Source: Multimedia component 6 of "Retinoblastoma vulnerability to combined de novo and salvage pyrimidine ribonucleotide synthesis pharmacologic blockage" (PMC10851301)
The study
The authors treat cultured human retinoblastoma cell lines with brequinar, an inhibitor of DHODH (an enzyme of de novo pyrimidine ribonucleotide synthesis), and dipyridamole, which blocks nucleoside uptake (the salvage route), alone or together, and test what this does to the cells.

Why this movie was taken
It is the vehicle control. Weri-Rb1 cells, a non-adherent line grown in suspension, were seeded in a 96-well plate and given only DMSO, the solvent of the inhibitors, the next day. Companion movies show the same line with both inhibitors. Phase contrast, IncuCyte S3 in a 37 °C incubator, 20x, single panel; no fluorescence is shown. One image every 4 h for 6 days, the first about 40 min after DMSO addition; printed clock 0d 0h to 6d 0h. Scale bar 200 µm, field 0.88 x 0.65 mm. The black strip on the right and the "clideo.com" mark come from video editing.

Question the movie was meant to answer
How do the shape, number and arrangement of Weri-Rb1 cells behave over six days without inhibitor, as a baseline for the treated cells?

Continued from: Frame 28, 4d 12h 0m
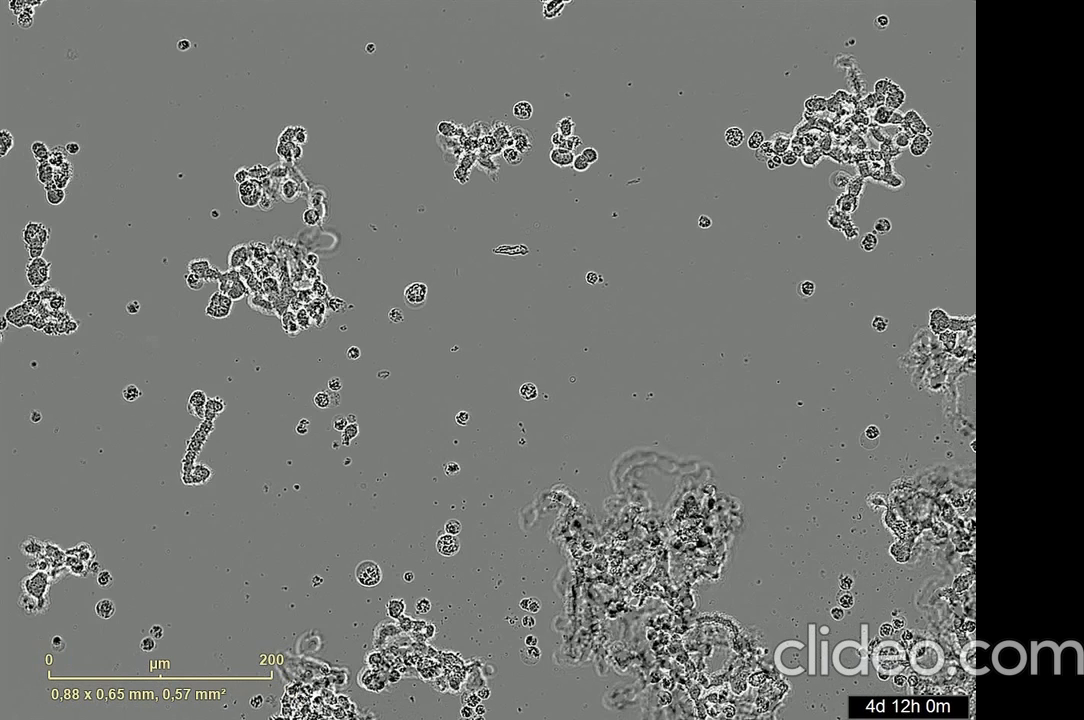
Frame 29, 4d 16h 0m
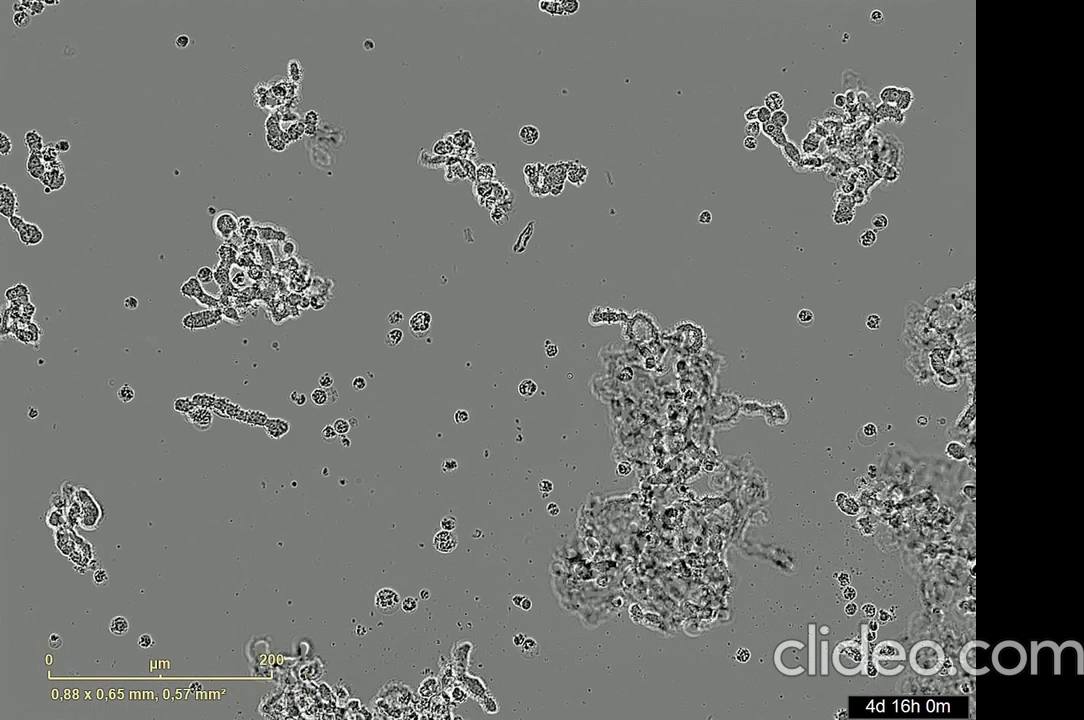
The largest Weri-Rb1 aggregate travels roughly 100 µm or more off the lower edge as one body, bringing nearly its whole outline into view: two broad lobes joined at a waist, about 300 µm long. Its joints carry the load of moving such a mass, while nearby single cells barely shift, so fluid probably moves the looser, less floor-bound aggregate more easily. The lifted loop seems to have settled back as sharp small rings and a short chain, and a few isolated cells now lie on the floor it vacated, never firmly held by it. The full outline still gives no growth rate, since no earlier frame shows it whole.

Elsewhere, the clump that touched the group at the sparse edge has separated again, so that contact did not last. The single cell beside the upper aggregate's row is no longer apart and has probably joined its swung-out arm. The straight chain rotates intact.

The lone cell remains single, the blistered cell whole, and damage scattered.

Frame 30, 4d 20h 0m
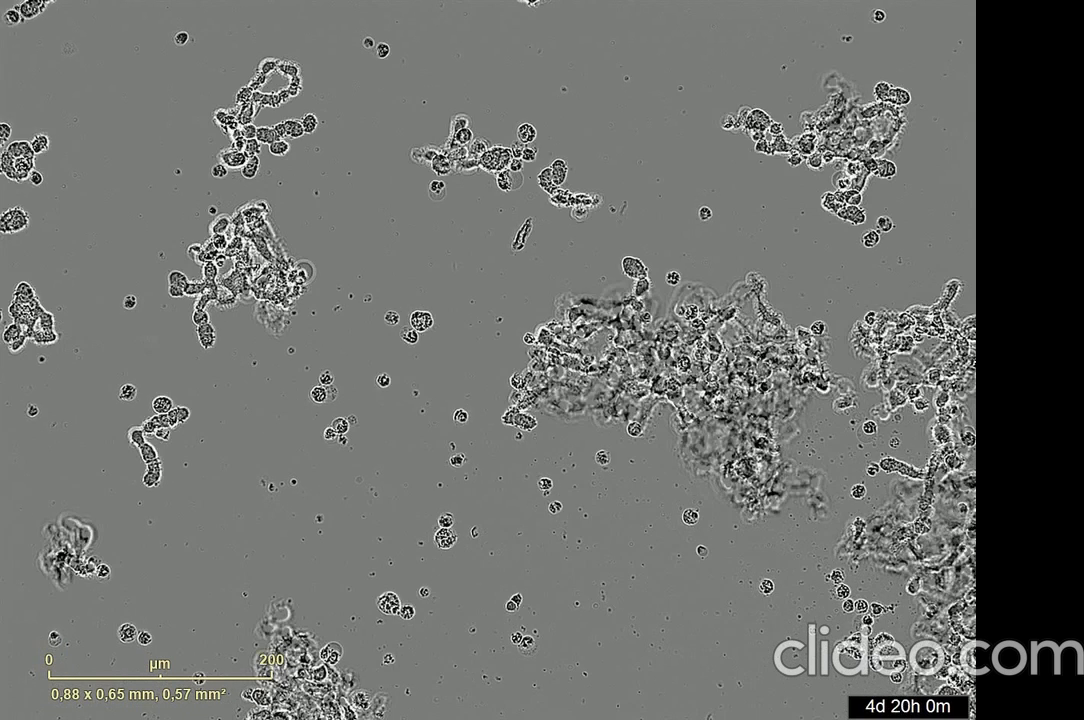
The largest Weri-Rb1 aggregate turns or refolds as one body and shifts several tens of micrometres further up: its upright, two-lobed outline becomes a broad mass with a hanging lobe, leaving the floor beneath almost bare. With so few cells left behind, its internal adhesion withstands reshaping. Its outline is whole in both frames and still spans about 300 µm, but folding and stacking prevent its area from measuring growth. One formerly isolated floor cell now lies at its rim, because the mass came to it.

The aggregates at the adjacent edge now appear linked by a cell strand, though part of this link may have been outside the field before. Elsewhere, the straight chain bends sharply without breaking, a clump near the top opens into a ring with arms, and the group near the sparser edge loses focus, probably lifting or tipping.

A second cell beside a small one near the top could be an arrival or a division. Most separate floor cells hardly move, the blistered cell remains whole, and no widespread breakdown appears under DMSO.

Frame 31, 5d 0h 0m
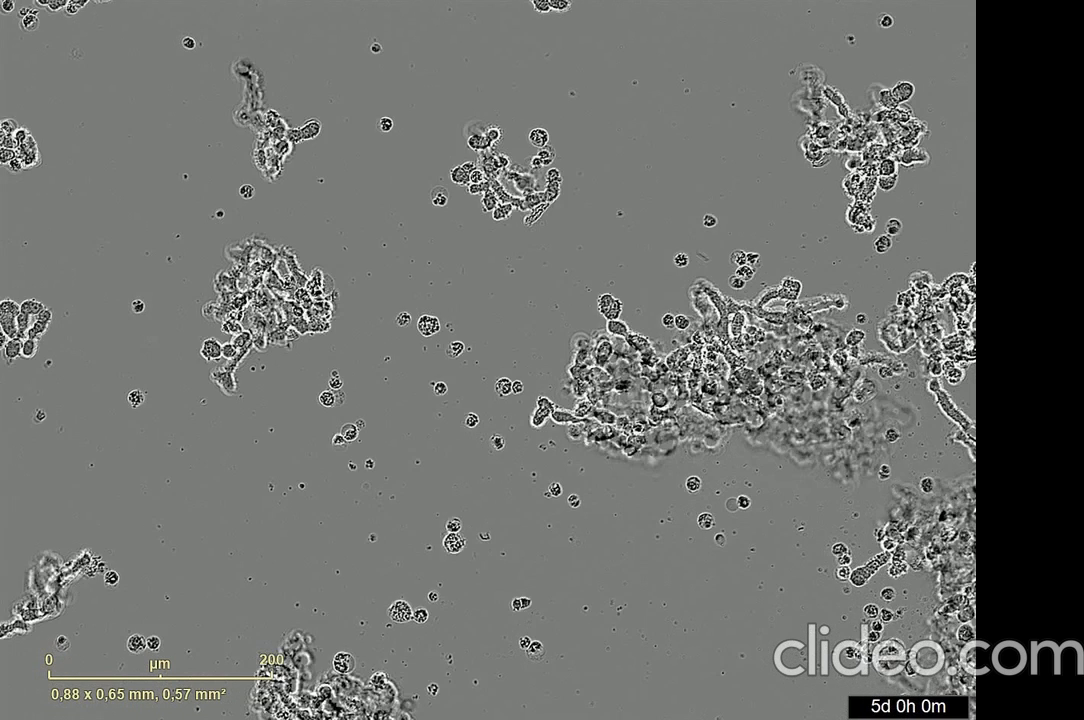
The Weri-Rb1 aggregates keep fusing and refolding. The two neighbouring chains near the top centre are now one curved group, so they have probably joined end to end. The largest mass draws its hanging lobe up into a flatter body, still roughly 300 µm across, with several chain-like arms along its upper rim and a blurred, probably raised, lower flank. It keeps its cohesion without rounding into a spheroid.

Connections also fail or shift: the strand linking the two edge aggregates no longer spans the floor between them, although its end leaves the field. The ringed clump has opened into a lifted arm. The bent chain is gone from its place, perhaps captured by the thicker cluster above it or drifted away.

The pair near the top that I left as arrival or division is a single small cell again, with another cell about 70 µm away; drift now seems likelier. Where the long-followed lone cell met the mass, the withdrawing rim leaves a large cell touching a clearly smaller one. The large one may be the lone cell; unequal sizes and the mass having just covered the spot favour a shed neighbour over division. Blisters remain scattered, with no widespread breakdown under DMSO.

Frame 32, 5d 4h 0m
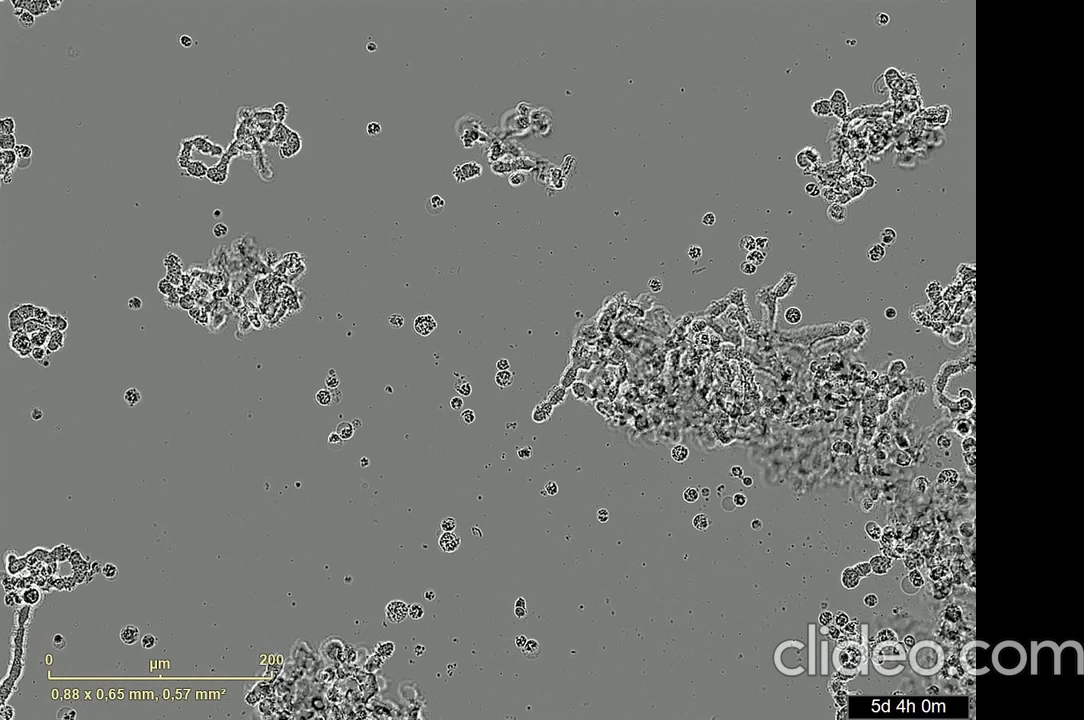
The largest Weri-Rb1 aggregate is apparently beginning to join the mass at the lower corner. Its raised, out-of-focus flank now reaches across floor that was nearly open four hours earlier, although overlap at different heights could mimic adhesion. Its upper arms swing and refold while staying rooted, and the pair of cells beside that rim is no longer distinct, so the advancing aggregate may have captured at least one.

Lifted chains also settle: the blurred arm near the top comes down as a small open loop still attached to its clump, and the group near the lower edge sharpens into a ring with a long tail. This strengthens the reversible-lifting explanation. Conversely, the curved group at top centre folds and partly loses focus, with a small cell cluster now separate beside it.

The group at the sparse edge becomes more compact, perhaps transiently. Most isolated cells barely move, and blistering remains scattered under DMSO; division still cannot be separated from merging and drift.

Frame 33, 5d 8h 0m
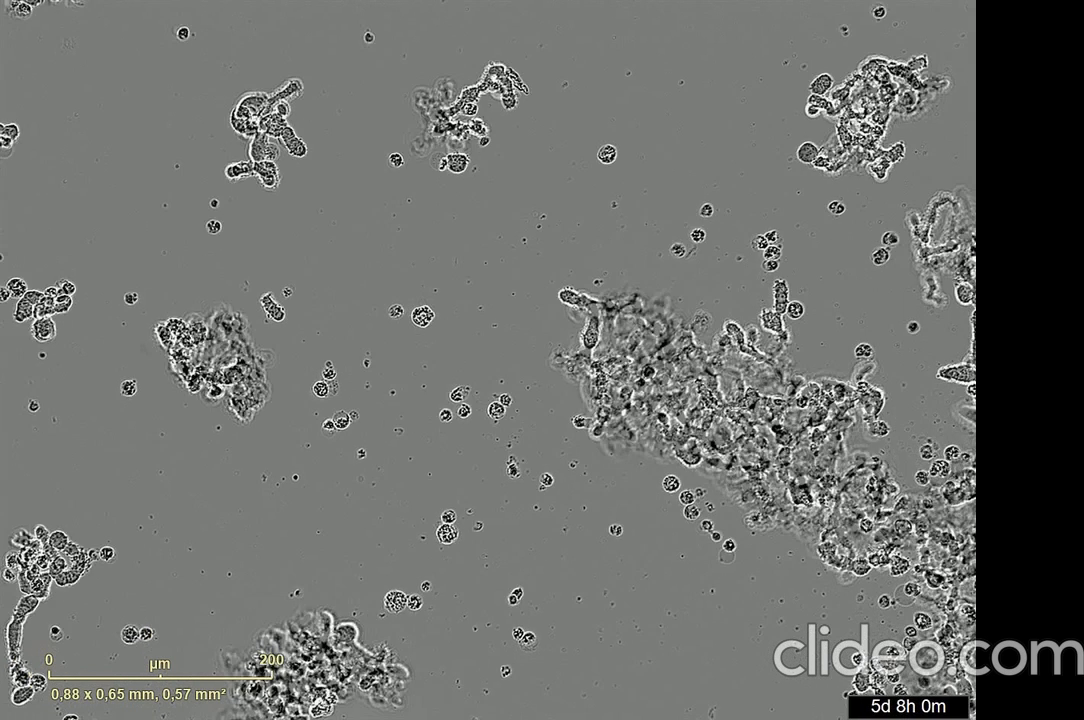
The largest Weri-Rb1 aggregate and the mass at the lower corner now form one continuous band, with sharply focused cells across the junction where only a blurred flank reached before. This favours real joining over the overlap I left open, though one interval cannot show that it will last. The corner mass's short projecting chain is no longer distinct, probably folded in, and the aggregate's long upper arms have swung or been drawn in.

Single cells ahead of the advancing lower flank, scattered four hours ago, now lie in a row along it. The mass probably pushed them directly or through displaced fluid without capturing them. One carries a clear blister and stays whole, so even a damaged cell survives the shove.

The group at the sparse edge reopens into branches, confirming that its compactness was transient, while the cluster beyond it narrows and partly loses focus, with a few cells now beside it, shed or drifted in. Damage remains scattered under DMSO, and proliferation is still unmeasured.

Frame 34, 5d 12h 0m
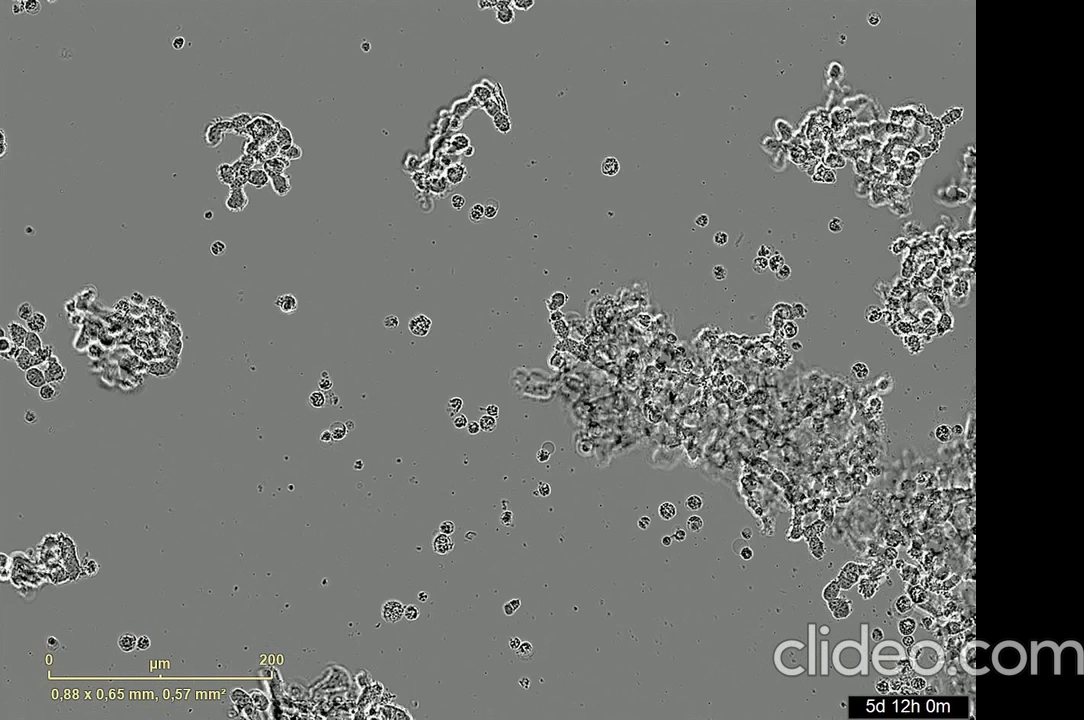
The join between the largest Weri-Rb1 aggregate and the corner mass has lasted a second interval, which supports adhesion, although the contact now looks narrower and partly out of focus. The upper arms stay drawn in, and two short chains swing out of the lower flank. The cells pushed into a row ahead of it have spread out again on open floor, so they were displaced without being captured.

Elsewhere, moving groups sweep up loose cells. The cluster on the sparse side travels about 80 µm toward the edge group, leaving a narrow gap. Two single cells that lay along its path are gone, probably captured or covered. At the opposite edge, a blurred open frame settles into a sharp mat where a pair of cells had lain, again suggesting capture.

The raised part of the top-centre group also comes into focus as a chain, supporting reversible lifting. The long-tailed group folds up or drifts out. Isolated cells mostly stay single, and damage remains scattered under DMSO.

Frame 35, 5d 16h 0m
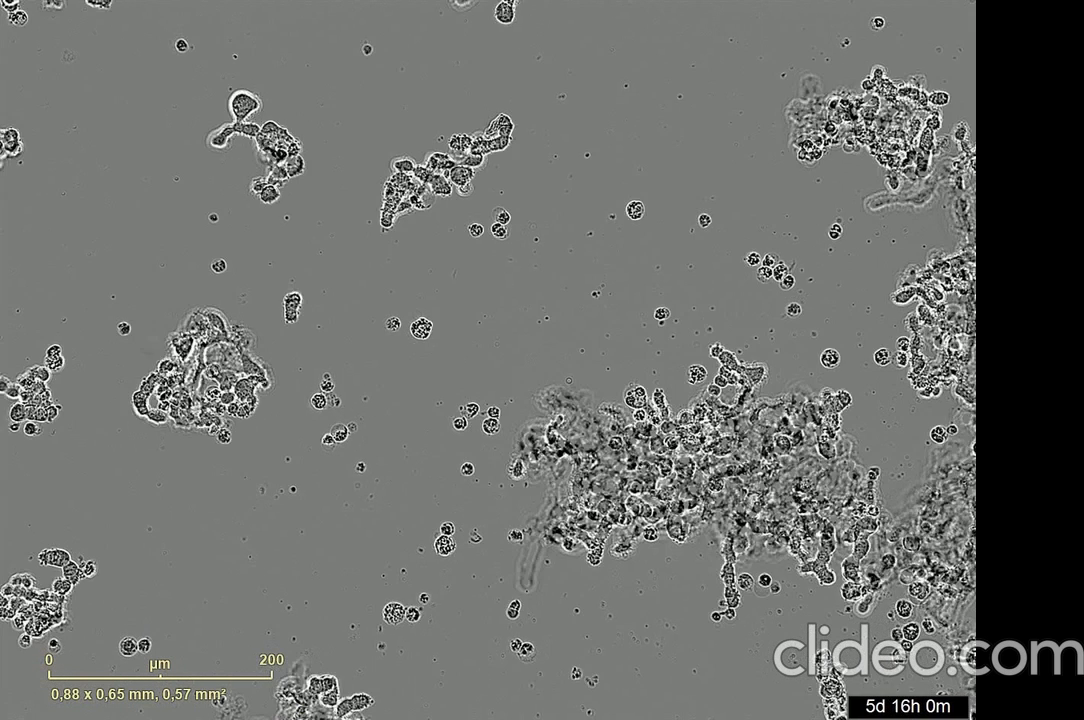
The largest Weri-Rb1 aggregate swings its far end down toward the lower edge, becoming a broad band about 300 µm long, and advances over loose cells it had only pushed aside before. The small cluster ahead of its lower flank is gone, probably captured or covered. A nearby blistered cell is shifted about 30 µm and stays whole. The vacated floor is almost bare, so the mass again moves as one body. It still touches the corner mass, for a third interval, but only at one end below a widening notch, like a hinge. A sharp chain hangs from its flank, and a blurred arm is probably raised.

The cluster on the sparse side reverses, moving about 70 µm away from the edge group without joining it, and opens into a looser frame. The top-centre group straightens, and the lower-edge group settles into branches.

Elongated doublets on the floor are not new divisions: one already showed two cells side by side a day earlier, and another looked elongated at 5d 8h and compact at 5d 12h, probably because a joined pair tipped upright. Damage remains scattered under DMSO.

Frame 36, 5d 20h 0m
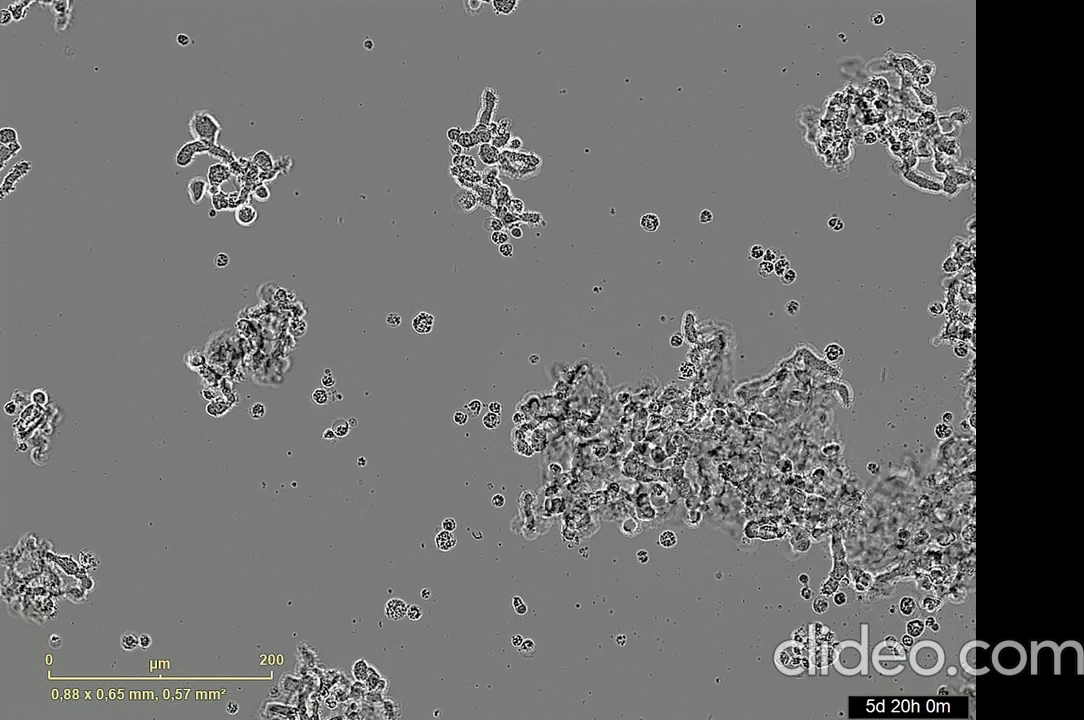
The largest Weri-Rb1 aggregate strengthens its hold on the corner mass: their contact, a hinge-like end four hours ago, now runs along a longer flank and lasts a fourth interval. Its centre barely shifts while its rim refolds, with two partly blurred arms swinging up against single cells that stayed nearly in place. The chain hanging from its lower flank is gone from its spot. A similar one hangs nearer the junction, and two single cells lie on floor its lower flank has left, probably shed or uncovered.

Smaller groups keep capturing. The sparse-side cluster tilts and partly lifts, and its upper end now covers the place of an elongated pair. The top-centre group turns upright and reaches three loose cells. The blurred arm at the upper right settles as a sharp chain, again supporting reversible lifting, while the upper-left clump opens into a ring.

Most isolated cells remain single. Widespread breakdown is still absent, and proliferation cannot be measured under DMSO.

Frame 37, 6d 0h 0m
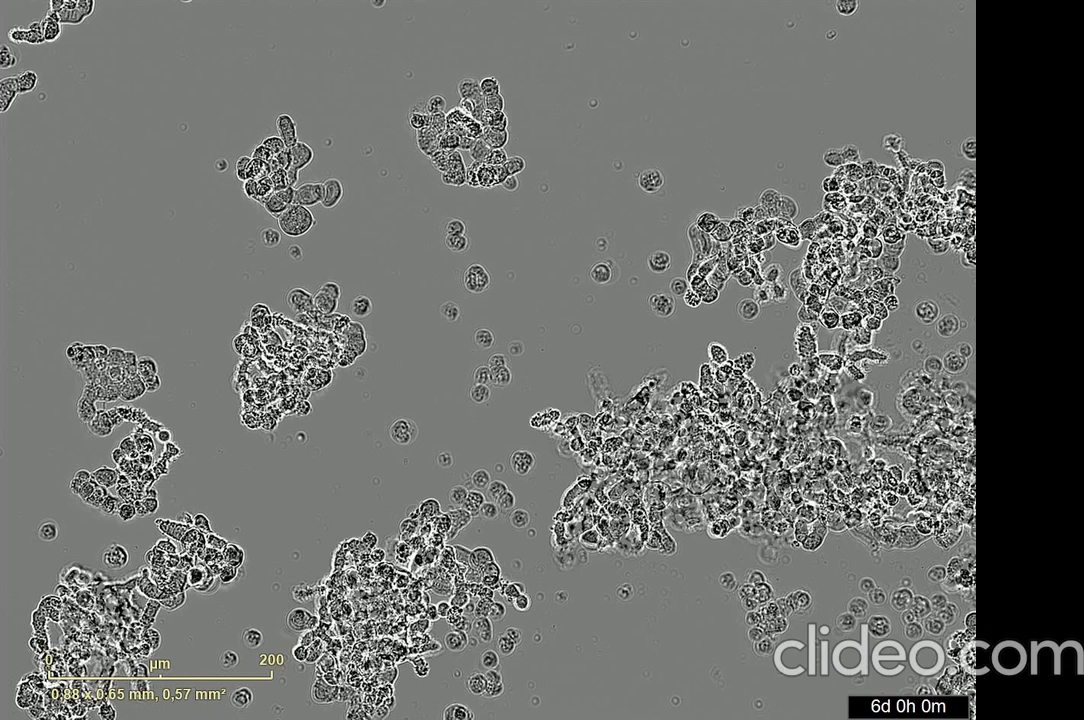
The Weri-Rb1 culture is redistributed as a whole in this last interval. The imaged site has also shifted, by about 45 µm: the inhibitor-treated well shows the same offset at this time, with its cells otherwise largely in place. Here that offset explains only part of the change. Even isolated floor cells, which had mostly kept their places for days, no longer match after allowing for it, and the groups have moved by unequal amounts and refolded. A local pulse of fluid in this well is likelier than sudden active migration, though the cause is not seen. Individual cells cannot be followed across this gap.

The upper-right aggregate now appears joined to the largest mass through a narrow bridge of elongated cells, with another clump attached at its side. Cells cover roughly 38% of the field, against about 27% four hours earlier; such a jump reflects the new view, redistribution and focus, not four hours of division.

The focal plane apparently sits higher, so sharper aggregates and paler, broader-looking floor cells do not show settling or swelling. Under DMSO the line ends as large, cohesive, multilayered aggregates without widespread breakdown. Net growth over six days is plausible but not measured here.

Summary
Weri-Rb1 cells lack functional RB1 (known from other work) and hold one another better than they hold plastic. At 0d 0h they lay as single cells, pairs and short chains. By 20 h, chains had met and joined into branched networks. From about 1d to 3d these folded, opened, split and rejoined within single 4 h intervals, so adhesion was strong enough to carry groups yet reversible. Arms that blurred and later settled sharply showed that groups lift and tumble, perhaps moved by fluid.

From 3d 12h, capture and stacking favoured larger, multilayered aggregates. At 4d 16h one about 300 µm long moved as a body while nearby floor cells barely shifted. It reached the corner mass by 5d 8h, and their contact persisted through 5d 20h. At 6d 0h another aggregate appeared bridged to it, although the imaged site had shifted about 45 µm and the culture had been rearranged as well. Blistered cells stayed scattered, and no compact spheroid or widespread breakdown appeared.

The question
The movie answers this partly. Arrangement is clear: scattered cells and chains (0d 0h) become branched groups (3d 0h), then large, cohesive aggregates (4d 12h, 5d 8h, 6d 0h). Shape is fairly clear: individual cells stay mostly rounded, often knobbly, without spreading, and few are blistered. The broader, paler cells at 6d 0h probably reflect focus.

Number is only partly answered. Cells cover about 17% of the field at first, 14-20% until 4d 12h, 25-28% from 4d 16h to 5d 20h, and 38% in the displaced last frame. The rise coincides with a large mass entering the field, while stacking hides cells, so net proliferation is likely but has no rate; no division was resolved. In the companion well with both inhibitors, coverage stays at about 12-17%, and the large networks give way to looser clusters of small, round cells. That agrees with growth under DMSO, from one field per condition.

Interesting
First, aggregates stay flexible and branched, and they never stop rearranging. After alignment on the floor, aggregate outlines in successive DMSO images overlap by only about 30-40% through most of the movie; with both inhibitors this rises to 70-80% after 5d. Fluid alone does not easily explain the difference: untreated cells may move actively, grip plastic less, or form larger bodies that catch more flow. The behaviour is clear, the cause a guess. Changing myosin activity, removing calcium and stopping fluid movement would separate these.

Second, one isolated cell stayed single from 2d 0h to 4d 16h, almost fixed in place from 2d 16h, and a pair of one large and one small floor cell stayed unchanged from 4d 0h to 5d 20h. Cells left on the floor may cycle slowly, need contact, or be injured. The persistence is fairly sure, the reason unknown. Tracking nuclear-labelled cells every 10-15 minutes, with EdU and a viability dye, would compare isolated and grouped cells.

Third, blistered cells persist: one from 2d 16h to 4d 12h, when an aggregate reached it, and another from 3d 16h to at least 4d 12h, apparently rolling. Damage may be tolerated or death may be slow. Viability is unknown; annexin V, a membrane-impermeant dye and caspase imaging would distinguish these.

